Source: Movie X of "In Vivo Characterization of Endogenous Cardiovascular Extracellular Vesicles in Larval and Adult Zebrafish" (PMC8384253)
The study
The authors use transgenic zebrafish with membrane-tethered fluorophores, intended to label chosen cell types and any extracellular vesicles (EVs) they release, and examine them by live imaging and after extraction.

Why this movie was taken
It tests the labelling approach in adults. An anaesthetised, agarose-mounted adult Tg(actb2:HRAS-EGFP); Tg(kdrl:mCherry-CAAX) fish is filmed live at superficial vessels. Red is membrane-tethered mCherry driven by an endothelial promoter; green is membrane-tethered GFP driven by a near-ubiquitous promoter. Single view. The opening frame carries a drawn overlay marking Vessels 1, 2 and 3, with arrows for blood flow direction; shading and the black box are graphics, not signal. The printed clock runs from 0.00 to 16.70 s in the usable frames; many frames are repeats. The exact frame interval for this movie is not stated. Scale bar 5 µm.

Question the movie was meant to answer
Can endothelial-derived labelled particles be seen in the peripheral circulation of a living adult fish and, if so, how do they behave?

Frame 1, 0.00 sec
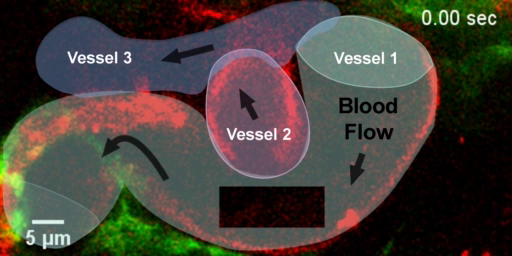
Endothelial cells line three superficial vessels in this living adult fish, forming the thin barrier between blood and tissue. Their kdrl-driven mCherry-CAAX is anchored to membranes, so any vesicle that buds from an endothelial cell should carry mCherry away with it. HRAS-EGFP, driven by the near-ubiquitous actb2 promoter, marks membranes of many cell types, including surrounding tissue. The experiment asks whether mCherry-bearing particles can be seen in the blood and whether they travel, slow or stick to the wall.

At the start, mCherry outlines the curved wall of Vessel 1, whose lumen narrows from roughly 22 µm to 12 µm, and forms two arcs on either side of Vessel 2, about 12 µm apart. Vessel 3 shows little endothelial signal in this section. Part of Vessel 1's wall is a line little more than a micrometre thick, while near its downstream bend it broadens to several micrometres, probably because the optical plane cuts the endothelium obliquely. EGFP is strongest in tissue outside the vessels and overlaps mCherry along that bend, where endothelial cells may express both or lie against EGFP-positive neighbours.

An mCherry-rich swelling about 3 µm across sits on Vessel 1's outer wall; it could be a thickened endothelial cell body or an attached particle. The authors' arrows send blood along Vessel 1 and into Vessel 2, but one still frame shows no movement, and the shading hinders judgement of faint signal in the lumen.

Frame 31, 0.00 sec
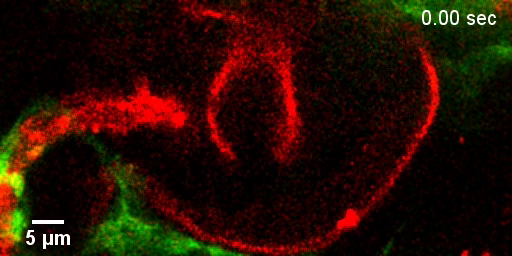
No biological time has passed: the clock still reads 0.00 s and the vessels are unchanged, so flow and particle movement remain untested. With the annotation gone, the endothelium can be read more clearly. The mCherry arcs of Vessel 2 leave a gap facing Vessel 1. Given the authors' arrow, Vessel 2 may branch from Vessel 1 here, although wall lying out of the optical plane could also leave a gap.

The lumens contain sparse, grainy mCherry signal. One tiny speck in the open lumen of Vessel 1 stands slightly above it, but in a single image it cannot be told safely from noise; very small or fast particles could still be missed. The 3 µm mCherry-rich body remains continuous with Vessel 1's wall and seems to bulge slightly into the lumen. That would suit either a thickened part of an endothelial cell or an adherent particle; whether it stays put under flow will help, but an anchored particle would stay too.

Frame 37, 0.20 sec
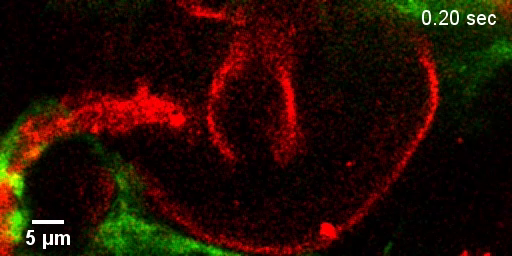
Blood plasma is carrying mCherry-bearing particles through Vessel 1. The 3 µm body I took for a possible wall thickening or anchored particle has slid about 3.7 µm along the inner face of the endothelium toward the downstream bend, while the wall and an mCherry spot outside the vessel stayed put. It is therefore a separate object in the lumen.

Its pace is steady, roughly 18 µm/s, without visible pauses. Two much fainter specks, each under about 1 µm, drift downstream at a similar speed, although one is about 5 µm from the nearest wall. That suggests sluggish flow carries all three; adhesion or rolling may slow the large body, but it is not needed to explain the pace.

The large body shows mCherry without obvious EGFP, much like the nearby endothelium, so an endothelial origin fits. It could be a large vesicle, an aggregate or a cell fragment; the specks are better candidates for smaller EVs, though blur hides their true size.

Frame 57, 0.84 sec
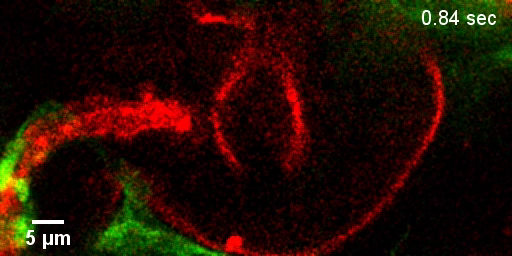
Flow keeps sweeping the large mCherry-positive body along Vessel 1's inner wall. It travels about 15 µm in 0.64 s, roughly 23 µm/s, a little faster than before. It never visibly pauses, which weakens the case for firm or stop-and-go adhesion; brief weak contacts remain possible. Fainter submicrometre specks move downstream at about 15-20 µm/s, so the large body is not lagging behind them.

From about 0.5 s, another speck appears at Vessel 2's mouth and creeps roughly 1 µm into that vessel by 0.76 s, only about 5 µm/s. A second faint speck lies deeper in its lumen. This supports a connection between the vessels, with the open arcs forming an entrance, and suggests slower flow there, perhaps at the dividing stream or close to the wall. A speck leaving the optical plane could also look slow.

By 0.84 s, the walls have shifted together by about 1 µm and the outside spot has faded, probably through tissue motion; this is too small to explain the particle's travel.

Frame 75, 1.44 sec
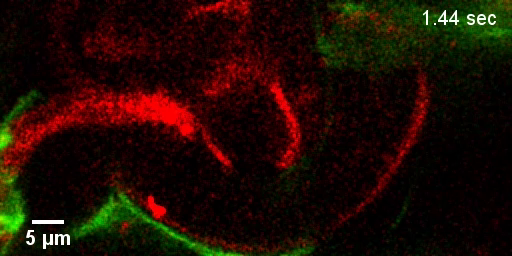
Flow has carried the large mCherry-positive body into the downstream bend of Vessel 1. It covers about 13 µm in 0.60 s, still with no visible pause, and after allowing for tissue movement in the same direction it travels along the wall at roughly 17-19 µm/s.

The body also shows a new shape. It stays rounded until about 1.0 s, then by 1.2-1.4 s a lobe projects into the lumen and leans downstream. An irregular object tumbling in near-wall shear would look like this, because faster fluid pushes its lumen side forward; bending, or brief contact with the endothelium, is also possible. The lobed outline fits an aggregate or cell fragment better than a single spherical vesicle.

Two submicrometre mCherry specks in the open lumen can be followed from about 0.9 to 1.3 s. Relative to the tissue, one moves at about 21 µm/s in the upstream part of Vessel 1 and the other at about 12 µm/s nearer the bend. Both move downstream, and the large body's pace lies between them, so plasma flow alone is enough to explain it.

Between 0.84 and 0.96 s the walls and surrounding EGFP-positive tissue change profile together, which suggests a new optical section rather than vessel remodelling.

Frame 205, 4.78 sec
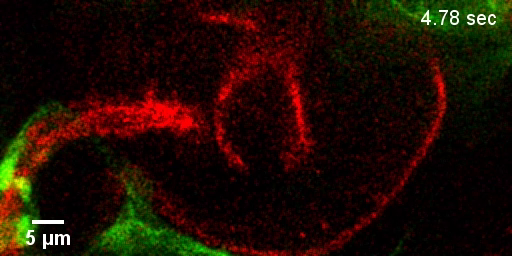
Flow carries the large mCherry-positive body around the bend of Vessel 1 and out of view, so the endothelium there does not capture it. Between about 1.65 and 1.95 s it fades to a faint smear beside the tip of the EGFP-positive tissue spur, then brightens again just beyond it. It probably passes out of the optical section and returns; brief contact with the wall there cannot be excluded. Past the tip it moves at only about 10-14 µm/s, while specks farther from the wall keep roughly 18-24 µm/s, as expected for a large body in slower near-wall fluid. It is round, about 2 µm across, by 2.1 s, which supports rotation or a different section through an irregular object. From 2.5 to 2.8 s it flattens and dims a few micrometres short of the field's edge, where the authors' drawing ends Vessel 1, so the blood probably carries it below or above the plane.

At 1.88 s the authors hold the image and mark three specks in Vessel 1 as kdrl(mCherry)-positive EVs. All three move downstream, at roughly 15-25 µm/s around that time. Other specks follow, and by 4.0-4.8 s those in the upstream stretch reach about 30-34 µm/s, so flow may be quickening. From 2.83 to 2.97 s another speck runs about 3.6 µm into Vessel 2, showing that its gap is a real opening fed from Vessel 1.

The walls and EGFP-positive tissue jerk and recover about once a second until 4 s, with a slow drift, perhaps from heartbeat, breathing or body movement.

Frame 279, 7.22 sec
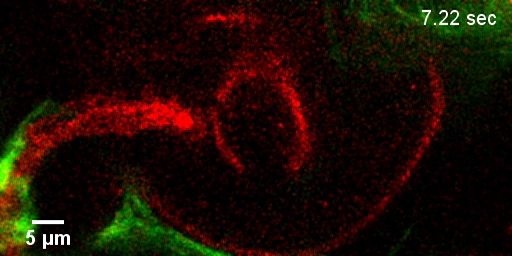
Flow through Vessel 1 has become faster. Small mCherry-bearing specks now cross its upstream stretch at roughly 37-55 µm/s and its downstream stretch at about 31-43 µm/s, against roughly 20-27 and 12-21 µm/s before 3 s. More cardiac output or lower resistance could do this, but the tissue is also drifting, and a section nearer the vessel's axis would sample faster fluid. The particles visible at 6.82 s are therefore simply swept on: specks near the upstream end and in mid-lumen move steadily downstream over the next few images, and none visibly accumulates on the endothelium. The speck 4-5 µm inside the upstream wall at 7.22 s cannot be the one seen there at 5.18 s, since at such speeds a free particle leaves that place within a fraction of a second, and the place is empty in between.

Vessel 2 takes particles too. A bright speck at 6.17-6.27 s and another at 6.20-6.33 s each advance about 2 µm into it, at roughly 20 µm/s, and a further speck lies inside it at 7.22 s.

At about 5.45 s the vessel walls and EGFP-positive tissue jerk together by about 3 µm, and most of this has recovered by 6 s. This is tissue movement, not remodelling. Vessel 2 stays open toward Vessel 1 throughout, while hazy endothelium at its far end probably marks wall curving out of the plane.

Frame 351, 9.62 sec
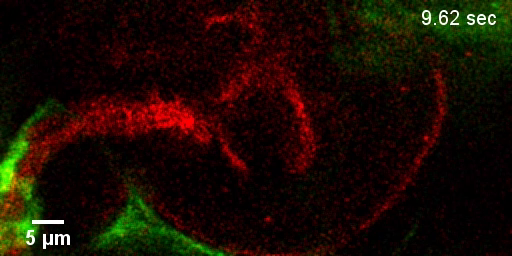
Flow keeps clearing submicrometre mCherry-bearing particles from the lumens, with no lasting build-up on the endothelium. Specks follow one another down Vessel 1, at about 44-56 µm/s in its upstream stretch and about 32-38 µm/s farther on, so the faster flow reached earlier is maintained. The higher speed in one stretch could reflect depth in the lumen, or blood leaving through Vessel 2. At 8.42 s a speck lies at Vessel 2's mouth, and at 8.82 s a brighter one sits in Vessel 1 near the EGFP-positive spur; it moves on toward the bend within about 0.1 s. By 9.62 s two others lie in Vessel 1, each roughly 5 µm from the nearest wall. One occupies nearly the same upstream region as the specks at 5.18 and 7.22 s, but particles there are seen moving through, so these are successive arrivals rather than one tethered particle.

By contrast, an mCherry spot outside Vessel 1's upstream wall barely moves from 8.82 to 9.62 s, probably because it sits in tissue, sheltered from flow.

The endothelium and EGFP-positive tissue jerk by 2-3 µm at about 7.4 and 8.5 s, briefly exposing other wall segments, then largely return. The gap before the first of these was nearly 2 s, so the motion is not a steady beat. This repeated motion leaves the vessels' architecture unchanged.

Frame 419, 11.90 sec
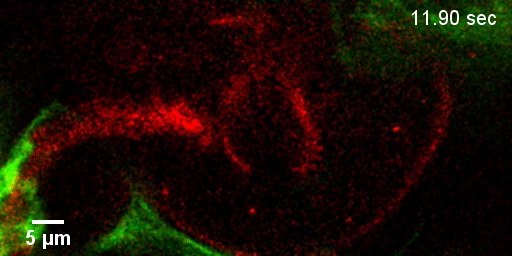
Flow continues to deliver small mCherry-positive particles to Vessel 1. At 11.90 s about four specks occupy its lumen at once, more than I noted in earlier views, and each is in motion. One entered near the upstream end at about 11.8 s and moves at roughly 45 µm/s. A bright one below Vessel 2's mouth, about 1 µm across, without obvious EGFP and roughly 7 µm from the outer wall, moves at about 28-30 µm/s, and a clear one nearer the bend at about 26-30 µm/s. Random arrival of sparse particles, or a favourable optical section, explains this number without a burst of endothelial release. The fainter speck near the second of these at 11.54 s was a different particle: specks in that stretch moved at about 30 µm/s, enough to carry it some 11 µm in the time available.

The clear speck near the bend lies almost where one appeared at 10.42 s, but it arrived from upstream only just before, so it was not tethered there. In contrast, an mCherry spot within the EGFP-positive spur recurs in place from 10.02 to 11.54 s, probably held in tissue.

The vessel architecture persists through further tissue jerks near 9.8 and 10.8 s, including Vessel 2's opening toward Vessel 1, and no particles accumulate on the endothelium.

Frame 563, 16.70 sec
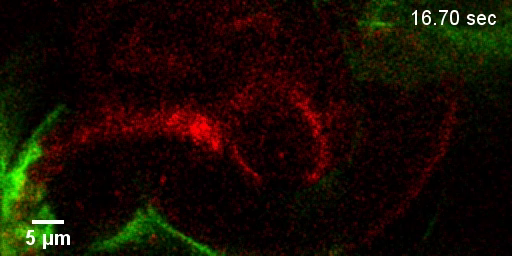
Endothelial-labelled particles keep entering Vessel 2 and are cleared from it. One speck enters the mouth at 14.80 s and advances about 1 µm by 14.93 s, roughly 9 µm/s after allowing for tissue motion. The speck about 1 µm across seen in the mouth at 15.18 s is not the same one: at 15.03 s it lies farther out than the first had already reached. It then moves about 3 µm inward by 15.20 s, on average some 17 µm/s, and seems to accelerate. A third crosses the mouth from 15.53 to 15.60 s. Entry into this branch is therefore sometimes slow and sometimes brisk, as expected if particles start at different distances from the wall or the dividing stream. At 16.70 s a fainter speck lies roughly 5 µm from the nearer arc, so it is not resting on the endothelium.

In Vessel 1, specks still stream past at about 32-49 µm/s, with no visible capture. Flow here is roughly twice as fast as in the first two seconds.

The vessels and neighbouring EGFP-positive tissue have drifted together by about 1-2 µm, with larger jerks near 12.3, 13.3, 14.8 and 16.2 s. The fading of Vessel 1's outer wall probably reflects a changed section together with a general loss of mCherry brightness, not endothelial loss.

Overall, the movie supports free circulation of mCherry-bearing particles. Size and motion alone cannot prove that they are EVs.

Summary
Endothelial cells line connected superficial vessels in this adult fish, and plasma carries mCherry-bearing particles past them. At 0.00 s a body about 3 µm across seems joined to Vessel 1's wall. By 0.20 s it has slid along the endothelium, showing that it is a separate object. Flow carries it downstream at roughly 10-23 µm/s without a clear stop. It looks lobed at 1.2-1.4 s, dims beside the tissue spur at 1.65-1.95 s, reappears beyond it, and leaves the optical plane by about 2.8 s. Smaller specks keep passing until 16.70 s, all in the authors' flow direction. They speed up, from about 12-27 µm/s in the first 3 s to about 30-55 µm/s after 5 s. Others run into Vessel 2, so its gap facing Vessel 1 is a real branch opening.

The endothelium and tissue jerk together and recover about thirteen times, at irregular gaps of 0.9-1.9 s, on top of a slow drift. Adult zebrafish hearts beat about 100 times a minute at 24 °C without anaesthesia [PMC7219707], faster than these jerks, so breathing or body movements are likelier, though a slowed heart is possible. Endothelial mCherry falls steadily by about half and EGFP by about a third, which suggests bleaching, with some change of section. The vessel architecture does not visibly remodel.

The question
Largely yes, with a limit on identity. Particles with the endothelial label are visible in the living adult's circulation, and they behave as flow-carried objects. The large body shows this at 0.00, 0.20, 0.84, 1.44 and 2.30 s. At 1.88 s the authors mark three specks as kdrl(mCherry)-positive EVs; all three move downstream at roughly 15-25 µm/s. Specks followed at about 2.3, 4.2, 7.2, 8.8, 11.9 and 15.0 s show that small particles keep arriving. No sustained upstream movement and no build-up on the endothelium appear. Brief contacts cannot be excluded, and many specks stay in the plane for only a few tenths of a second.

The movie shows no particle leaving an endothelial cell. mCherry makes endothelial origin likely, but blur hides true size, so EVs, aggregates and cell fragments cannot be separated, and no unlabelled fish is shown here to exclude autofluorescence.

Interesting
First, the large body changes outline as it travels beside the wall. It may be a tumbling endothelial fragment or apoptotic body; tumbling is moderately likely, its identity unknown. Annexin V labelling, a nuclear reporter and faster volumetric imaging would help.

Second, much of the endothelium and the clearest particles show little EGFP, although the actb2 promoter is near-ubiquitous. Endothelial cells may express it weakly here, so their vesicles may carry little EGFP. I am fairly sure of the low signal, but not the cause; detection settings could contribute. Sorted endothelial cells and plasma EVs could be tested for both proteins.

Third, specks in Vessel 1 roughly double their speed within about 5 s and stay fast. I am confident of the change in particle speed, less so of its cause: stronger cardiac output, vessel relaxation elsewhere in the network, or drift of the section toward the faster centre of the lumen. Entry into Vessel 2 is slower and more variable, about 5-22 µm/s, which could prolong particle contact with endothelium at the branch. Injected tracer beads, an ECG and fast three-dimensional tracking would separate these causes and reveal any selective retention of EVs.

